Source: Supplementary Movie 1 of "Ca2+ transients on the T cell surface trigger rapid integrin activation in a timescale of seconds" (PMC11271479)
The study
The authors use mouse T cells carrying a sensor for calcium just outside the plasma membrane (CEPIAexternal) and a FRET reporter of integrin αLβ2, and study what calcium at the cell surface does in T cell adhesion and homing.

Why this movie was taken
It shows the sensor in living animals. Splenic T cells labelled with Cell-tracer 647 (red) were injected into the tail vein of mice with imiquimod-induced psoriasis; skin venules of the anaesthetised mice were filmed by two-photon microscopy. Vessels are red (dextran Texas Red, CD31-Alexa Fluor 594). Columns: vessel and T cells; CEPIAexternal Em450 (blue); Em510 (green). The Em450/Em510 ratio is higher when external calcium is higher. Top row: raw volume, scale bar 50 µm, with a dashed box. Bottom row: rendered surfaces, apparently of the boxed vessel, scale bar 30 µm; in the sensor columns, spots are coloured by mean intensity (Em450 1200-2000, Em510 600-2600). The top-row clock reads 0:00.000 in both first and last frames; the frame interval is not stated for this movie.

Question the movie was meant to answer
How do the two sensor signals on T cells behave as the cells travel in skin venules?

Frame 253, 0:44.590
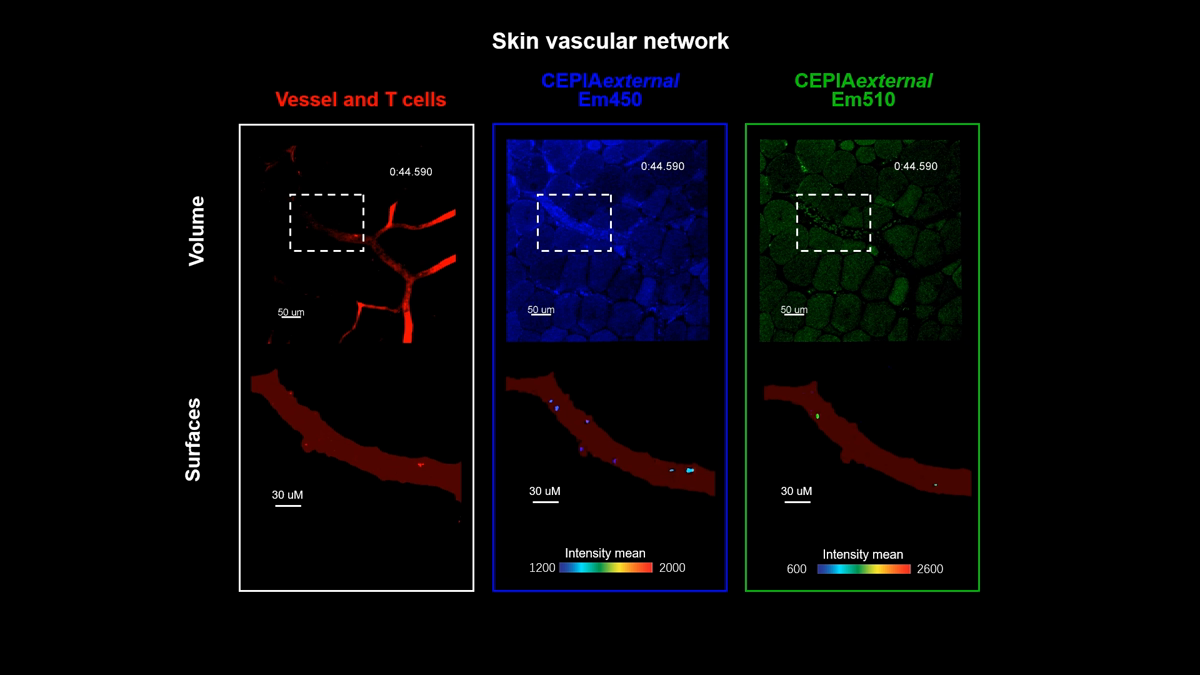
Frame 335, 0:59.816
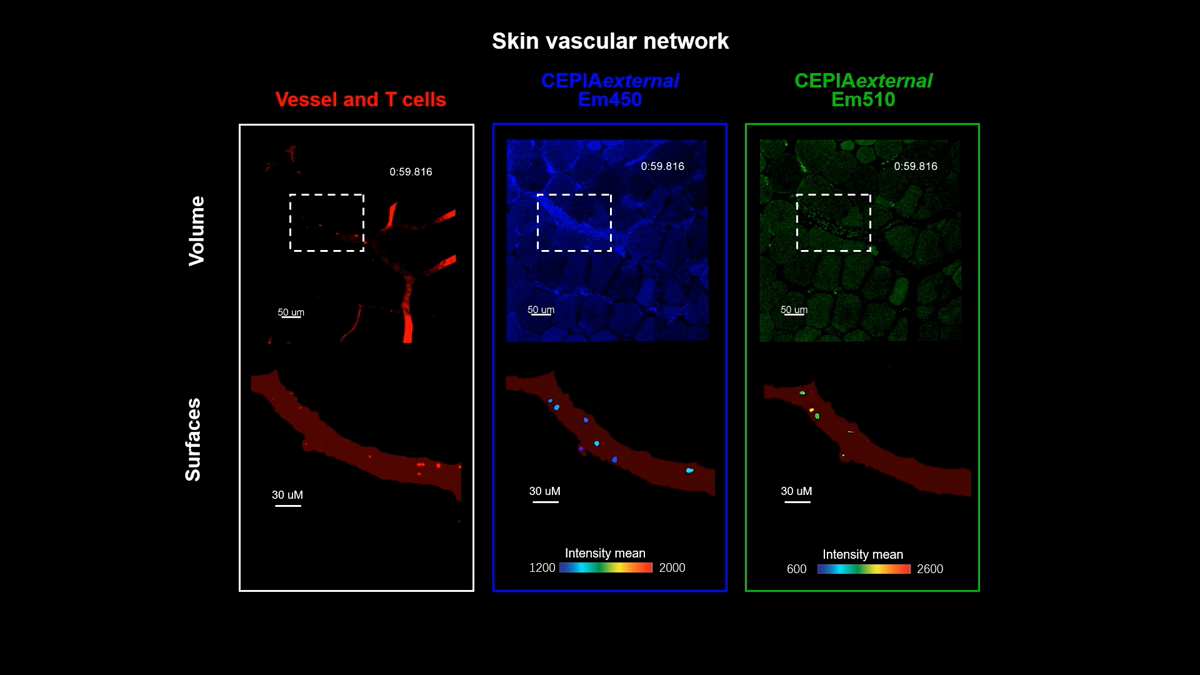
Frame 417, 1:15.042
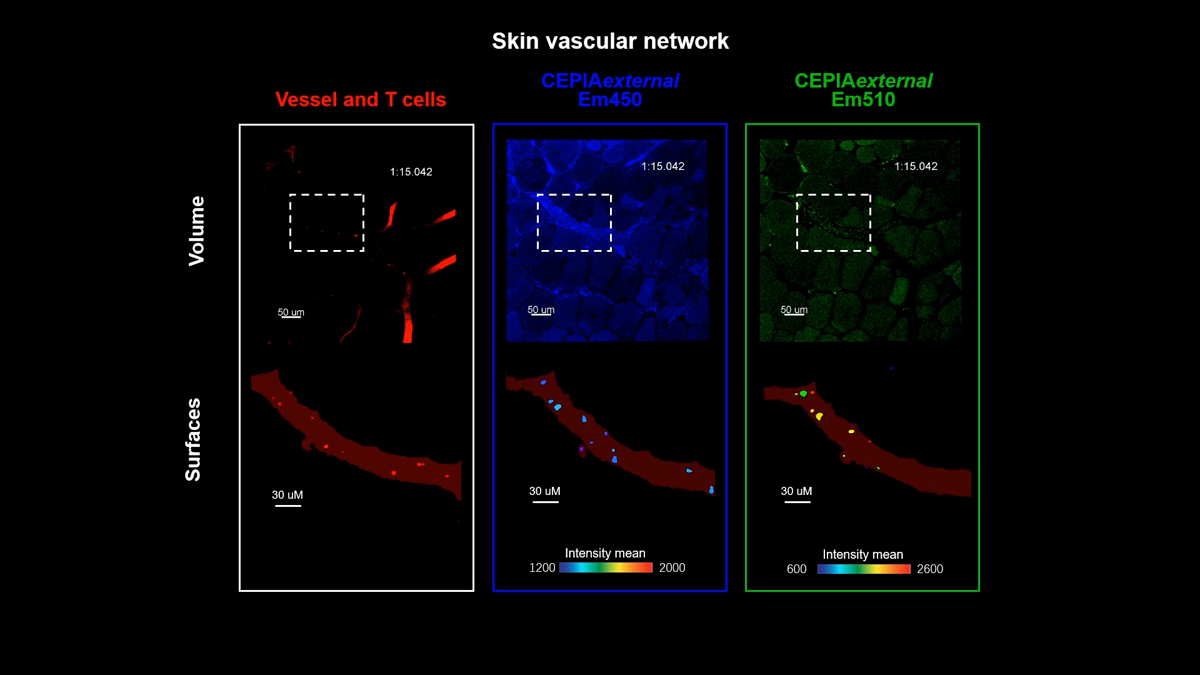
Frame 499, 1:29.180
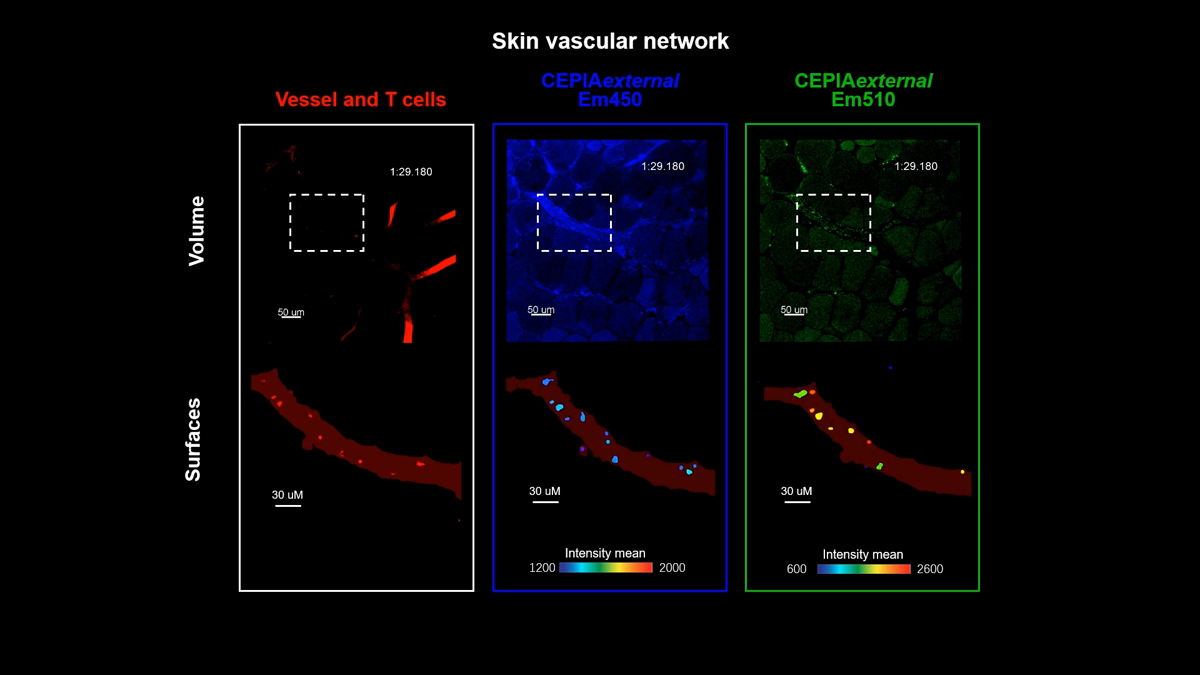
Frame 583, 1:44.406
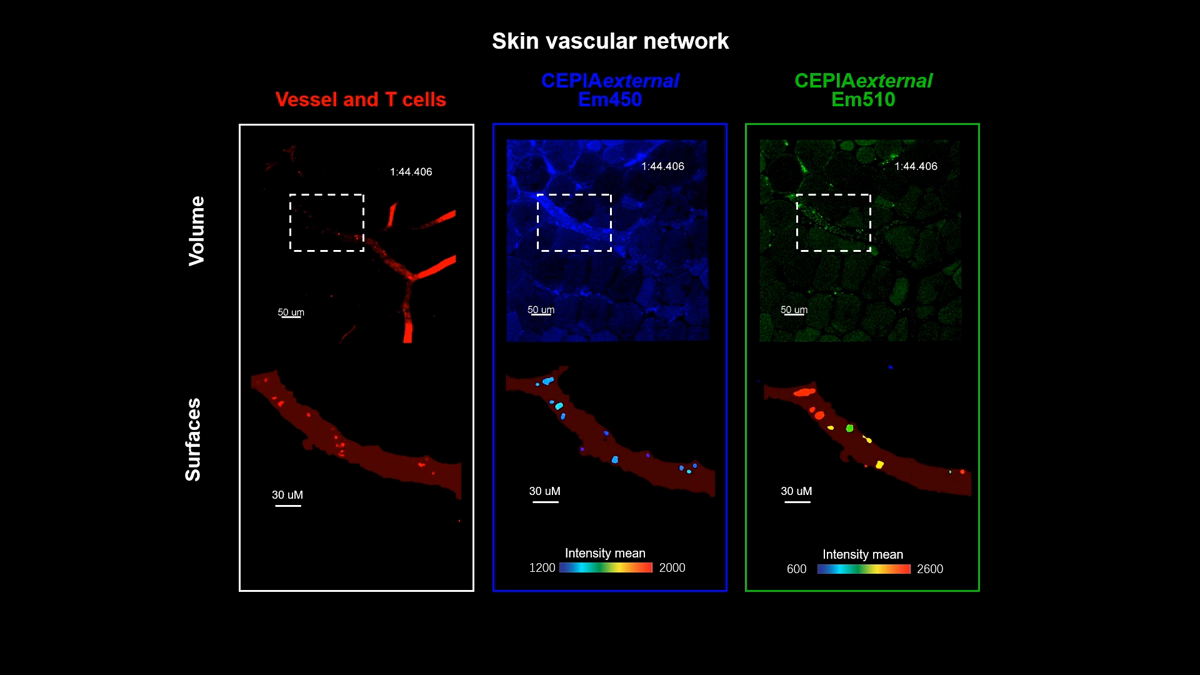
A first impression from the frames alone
Em510 gain on retained sites is graded along the vessel, in roughly the order that dextran is lost. Seen: Em510 becomes persistent first at the pair and tip near the forked end, then mid-vessel, then at the lower wall, and last beside the junction end. When the rendering stops, the tip and pair are at the top of the scale, the mid and lower-wall sites lie below them, and several sites near the junction are small. The forked half is also where dextran is dimmest at the start and disappears early. Inference: the gradient could follow time since arrest (a progressive fall in surface calcium), slow plasma exchange acting on T cells, accumulated light dose, or less screening by dextran or blood. A position-dependent process would look like a calcium response because cells also arrested there. The column offsets could shift the absolute times but not the order within the Em510 column.

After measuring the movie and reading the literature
Fork-end sites light up first, mostly by age
In one inflamed mouse skin venule, eight green sensor spots tended to appear earlier and grow larger near the forked end, mostly in line with how long each spot had been visible, but why they brighten is untested and similar brightening occurred outside the vessel.

The decisive tests cannot be run here: there are no raw background-corrected stacks, no calcium-insensitive sensor, no dextran-free run and no measured arrest time for each cell. What follows is order and size in one rendered vessel, eight sites.

The first reader saw Em510 sites becoming persistent from the fork toward the junction, in roughly the order in which dextran disappears. The pattern is there, loosely. Pair and tip persist from 34-53 s, mid-vessel and lower wall from 64-74 s, junction end from 83 s. A small site beside the pair breaks the order at 89 s, and the late junction-end site is nearly at the top of the colour scale. Position against onset is suggestive only (rho 0.67, p 0.07). Dextran half-loss runs the same way but takes 10 s, 33 to 43 s, and onset lags it by 15-55 s at 7 of 8 sites. A shared direction is seen; a shared clock is not.

Size follows how long a site has been visible. Equal-age areas overlap at 8 of 8 sites, and position adds nothing once Em510 onset is fixed. That favours a site-intrinsic course, by the reader's own test, but onset is a detection threshold. When Em450 onset serves as age instead, position does remain (partial 0.81 for onset, -0.73 for area, 7 sites). The two measures disagree, so I hold the age account at about even odds. That upstream sites were filled first is inference from one rolling cell in Fig. 8b.

Why sites brighten is open. The rendered Em450/Em510 ratio falls at 5 of 8 sites, as a calcium fall would predict, is flat at one and rises at two; Em450 area grows at 7 of 8; the tip outgrows a single cell; and red tracer becomes persistent after Em510 at 6 of 8. Off the vessel, 13 usable patches brighten in Em510 and Em450 falls at 9 of the 11 with a reading. Three of three background cells fade, most toward the fork. An uncorrected ratio fall is therefore not specific to vessel T cells, though labelled cells in those patches are not excluded.

The nearest known result is the source paper itself (PMC11271479, opened): Fig. 8c,d plots the single-cell time course, but neither the text read nor Figs 8 and 9 give an order along the vessel. PMC6008471 shows positional preference in adhesion without a sensor. In Movie 3 both venules lose dextran, the control sooner. The observation is partly confirmed, its cause untested and its interest modest.

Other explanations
Not exclusive; figures do not sum to 1.
1. Progressive surface-calcium fall after arrest, about 0.4 as part of the growth. For: rendered ratio falls at 5 of 8 sites; mid A loses Em450 while Em510 grows; Fig. 8c,d. Against: ratio flat or rising at 3 of 8; Em450 area rises at 7 of 8; the paper's mean ratio falls mostly within 12 s while sites grow for over 40 s; off-vessel patches imitate the same change (below).
2. Field-wide optical change (light dose, bleaching, focus, autofluorescence), about 0.25 as main cause, likely a contributor. For: 3 of 3 background cells measured fade, most on the fork side (left 65 to 12, below vessel 40 to 11, right 44 to 36); of 24 brightening patches 17 lie over 10 px from the centre line, 13 after dropping 4 near the clock, and Em450 falls at 9 of the 11 with a reading; a streak present from frame 1 goes Em510 75 to 120, Em450 131 to 77. Against: sites switch on separately; the small site near the fork is late; xy drift is under 0.4 px; a labelled cell in the off-vessel patches is not excluded.
3. Less screening by dextran or blood, about 0.1. For: same direction, loss comes first. Against: half-loss is complete by 43 s along the sampled vessel while onsets run to 89 s, though about a quarter of the signal remains toward the junction at 60 s and some returns later.
4. Slow plasma exchange acting on T cells, about 0.15. For: downstream delay after Em450 onset (partial 0.81, 7 sites). Against: rests largely on one lower-wall site; no flow measured.

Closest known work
Nearest: PMC11271479 (opened; source paper). Same sensor and vessel; Em510 rise and ratio fall with time through rolling to arrest. Left as new: only the loose fork-first order of 8 sites, its poor match in time to dextran loss, and the off-vessel patches that behave alike.
PMC6008471 (passages opened): leukocyte adhesion is greatest just after capillary-to-venule expansions and depends on ICAM-1. Same: adhesion has preferred positions along a venule. Differs: no calcium sensor or time order of a reporter.
PMC10556026 (not opened; abstract): interstitial calcium sensors GreenT-ECs; no T cells or venules in the abstract.
Searches 21, 22, 28, 29, 30 and 38 showed no graded surface-calcium signal along a vessel; a short search of titles and abstracts.

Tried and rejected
A check used a wrong crop and a check ran out of memory; neither is used. A raw Em510 kymograph shows discrete late bands about 10 and 33 px from the fork, not a smooth gradient; its junction end is contaminated by the dashed box. Four off-vessel patches near the clock were dropped. Mid-site A was dropped from the Em450-onset statistics because its Em450 spot did not persist. Colour decoding is approximate, clipped at 2600 and unreliable for sites of few pixels. Many correlations were run on 7-8 sites without correction; p values are descriptive. Movie 2 is display-saturated: its single cell goes from 121 to 177 in Em510 between early samples and then stays level, with no steady area growth, which gives no support to slow growth but is not a fair test. My first draft said the growth should not be called a calcium fall; the 5 of 8 falling ratios made me weaken that to 'not shown'.

